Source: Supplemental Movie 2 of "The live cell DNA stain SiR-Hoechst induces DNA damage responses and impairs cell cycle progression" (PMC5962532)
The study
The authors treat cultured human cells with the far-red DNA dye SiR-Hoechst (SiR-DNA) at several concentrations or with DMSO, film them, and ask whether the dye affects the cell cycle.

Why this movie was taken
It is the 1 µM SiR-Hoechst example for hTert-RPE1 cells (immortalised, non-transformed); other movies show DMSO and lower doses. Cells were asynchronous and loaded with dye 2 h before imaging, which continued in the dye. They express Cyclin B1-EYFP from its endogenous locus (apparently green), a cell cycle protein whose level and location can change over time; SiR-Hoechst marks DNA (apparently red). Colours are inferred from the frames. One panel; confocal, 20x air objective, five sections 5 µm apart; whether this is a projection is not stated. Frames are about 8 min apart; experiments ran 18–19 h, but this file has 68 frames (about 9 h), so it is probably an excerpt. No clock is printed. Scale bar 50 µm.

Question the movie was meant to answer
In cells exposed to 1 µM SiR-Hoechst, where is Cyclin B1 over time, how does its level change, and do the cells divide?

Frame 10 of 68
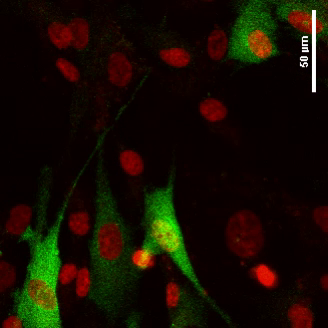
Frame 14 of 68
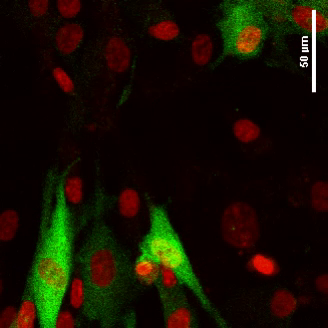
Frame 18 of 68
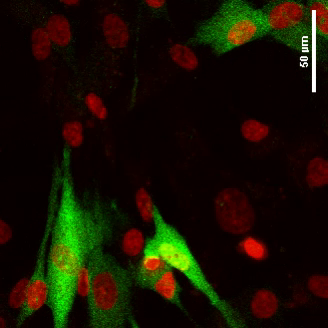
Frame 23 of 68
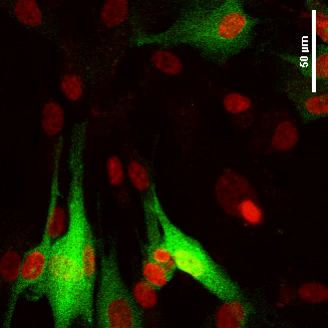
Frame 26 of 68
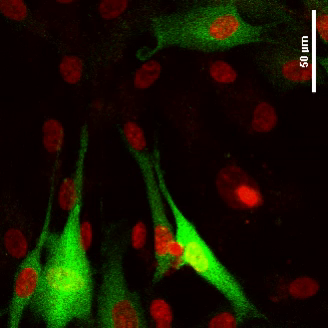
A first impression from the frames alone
Long nuclear Cyclin B1 retention ends in opposite fates, and Cyclin B1 abundance does not obviously decide which. Seen: both cells hold nuclear Cyclin B1 for about three hours or more with uncondensed DNA. The spindle-shaped cell then forms a plate (33-35) and divides (36-39); the left-hand cell loses Cyclin B1 without dividing. The left-hand cell is at least as bright in its cytoplasm early on, so it does not look short of Cyclin B1. Inference: nuclear retention here may be a decision window, not a commitment, with fate set by CDK1 activation against an inhibitor such as p21. Neither is imaged.

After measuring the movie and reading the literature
One cell divided after hours of nuclear Cyclin B1
In dye-treated human cells, one cell of the four whose outcome could be followed kept the division protein Cyclin B1 enriched in its nucleus for about two to three hours and still divided, while the other three lost the protein without dividing.

What could not be tested comes first. p21, CDK1 activity and DNA damage are not imaged in these cells, so the proposed cause is untested. The pattern was also looked for in other dividing cells and not found again (0 of 9 in movies 3 and 4). It rests on one cell.

Cyclin B1 normally enters the nucleus minutes before mitosis. In damaged, non-transformed cells it can be held in the G2 nucleus and destroyed without division, a step described as the point of no return. The first reader saw both outcomes here after long retention, and the pixels bear this out.

In the spindle-shaped cell the nuclear-to-cytoplasmic ratio rose from 0.55 at frame 1 to above 1 at frame 9 and stayed there to about frame 31, roughly three hours. The DNA then condensed, formed a plate and separated at frame 37. With a stricter cytoplasmic reference and unclipped signal, clear enrichment covers about 1.8 hours and is modest; against the brightest cytoplasm the ratio is only about 1. In the left cell the ratio held at 1.1-1.36 from frames 26 to 47, then cytoplasm and finally nucleus went dark without condensation or rounding.

To avoid choosing cells by eye, I screened all tracked nuclei in the three RPE1 dye movies. Six had sustained strict enrichment: one divided, three lost Cyclin B1 and two were unresolved. Most resolved cells therefore follow the known rule, and the spindle cell is the exception.

The abundance claim is only partly right. The left cell had more total signal and brighter cytoplasm when its nucleus equalised, so it was not obviously short. But the spindle cell's brightness kept climbing to saturation while the left cell levelled off. Two cells cannot tell whether that trend decides fate.

My preferred account is a mild G2 delay with recovery (about 50%). The main rival, weak exclusion in a thick cell preparing normally for mitosis, is close behind (about 35%).

The source paper shows the left cell's fate and fast import before mitosis (Fig. 1), and higher p21 in fixed G2 cells with nuclear Cyclin B1 than in mitotic ones (Fig. 3b). It does not show long retention followed by division. Irradiated RPE-1 work already found similarly low Cyclin B1 in recovering and translocating cells compared with direct losers. The paper naming translocation the restriction point could not be opened, so absence from print is provisional.

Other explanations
1. No retention: weak exclusion in a thick, narrow cell during mitotic build-up (about 35%). For: N/C97 is about 1; movie 4 cell o4g crept to 0.8 over about 10 frames and then read about 1 when clipped. Against: the same cell excluded the protein at f1 (0.50-0.55) and sections are about 2 µm.
2. Very long prophase or antephase (about 10%). For: ends in mitosis. Against: interphase DNA texture to about f30; import in most other dividers took 1-3 frames.
3. Concentration or slope of Cyclin B1 decides (not excluded, and opposes the reader's title; compatible with the readings above). For: the spindle cell rose to clipping, the left cell plateaued. Against: 1 cell at lower left had ring values of about 205-208 at f65-66 and condensing DNA at f68, near the left cell's plateau; its division is not seen.
4. Clipping, overlap or drift (under 5%). Late ratios are affected, f9-f16 are not; red signal is steady.

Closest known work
NEAREST OPENED: PMC5418196 (passages). RPE Cyclin B1-eYFP, etoposide; nuclear translocation is called the point of no return, p21-dependent; checkpoint slippage is mentioned. Same: reporter and retention then loss. Left as new: one cell with prolonged nuclear enrichment that divides; not described in the passages read (its Fig. S1F on slippage was not seen).
PMC5007458 (opened, passages). RPE-1 Cyclin B1-YFP, irradiation; recovery, translocation and direct loss. Recovering and translocating cells both had lower Cyclin B1 than direct losers, so the weak link between level and recovery versus retention is close to published. Recovery and translocation are separate outcomes there.
PMC12316910 (opened, passages). p21 starts G2 collapse; cyclin destruction makes it irreversible.
PMC4615111 (Mullers 2014; title: nuclear translocation marks the restriction point). Not openable; the most direct conflict, unread.
PMC5962532: source paper.

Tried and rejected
Green-red correlation in the nucleus was not informative (-0.5 to 0.4). Late integrated green in the spindle cell was rejected as a level (up to about 60% clipped). Tracks o4a and o4b share the same mask at f33-35 and o4b is poor to about f40, so only their later frames count. Movie 3 cell o3E tracking was lost before f22; by eye about 5 frames. Two movie 3 cells (o3B, o3C) lost Cyclin B1 with N/C about or below 1 rather than strong retention. The large movie 3 nucleus has masks cut by the box and a bright neighbour in a check. Left-cell values after f57 were not used. One script crashed and was repeated.

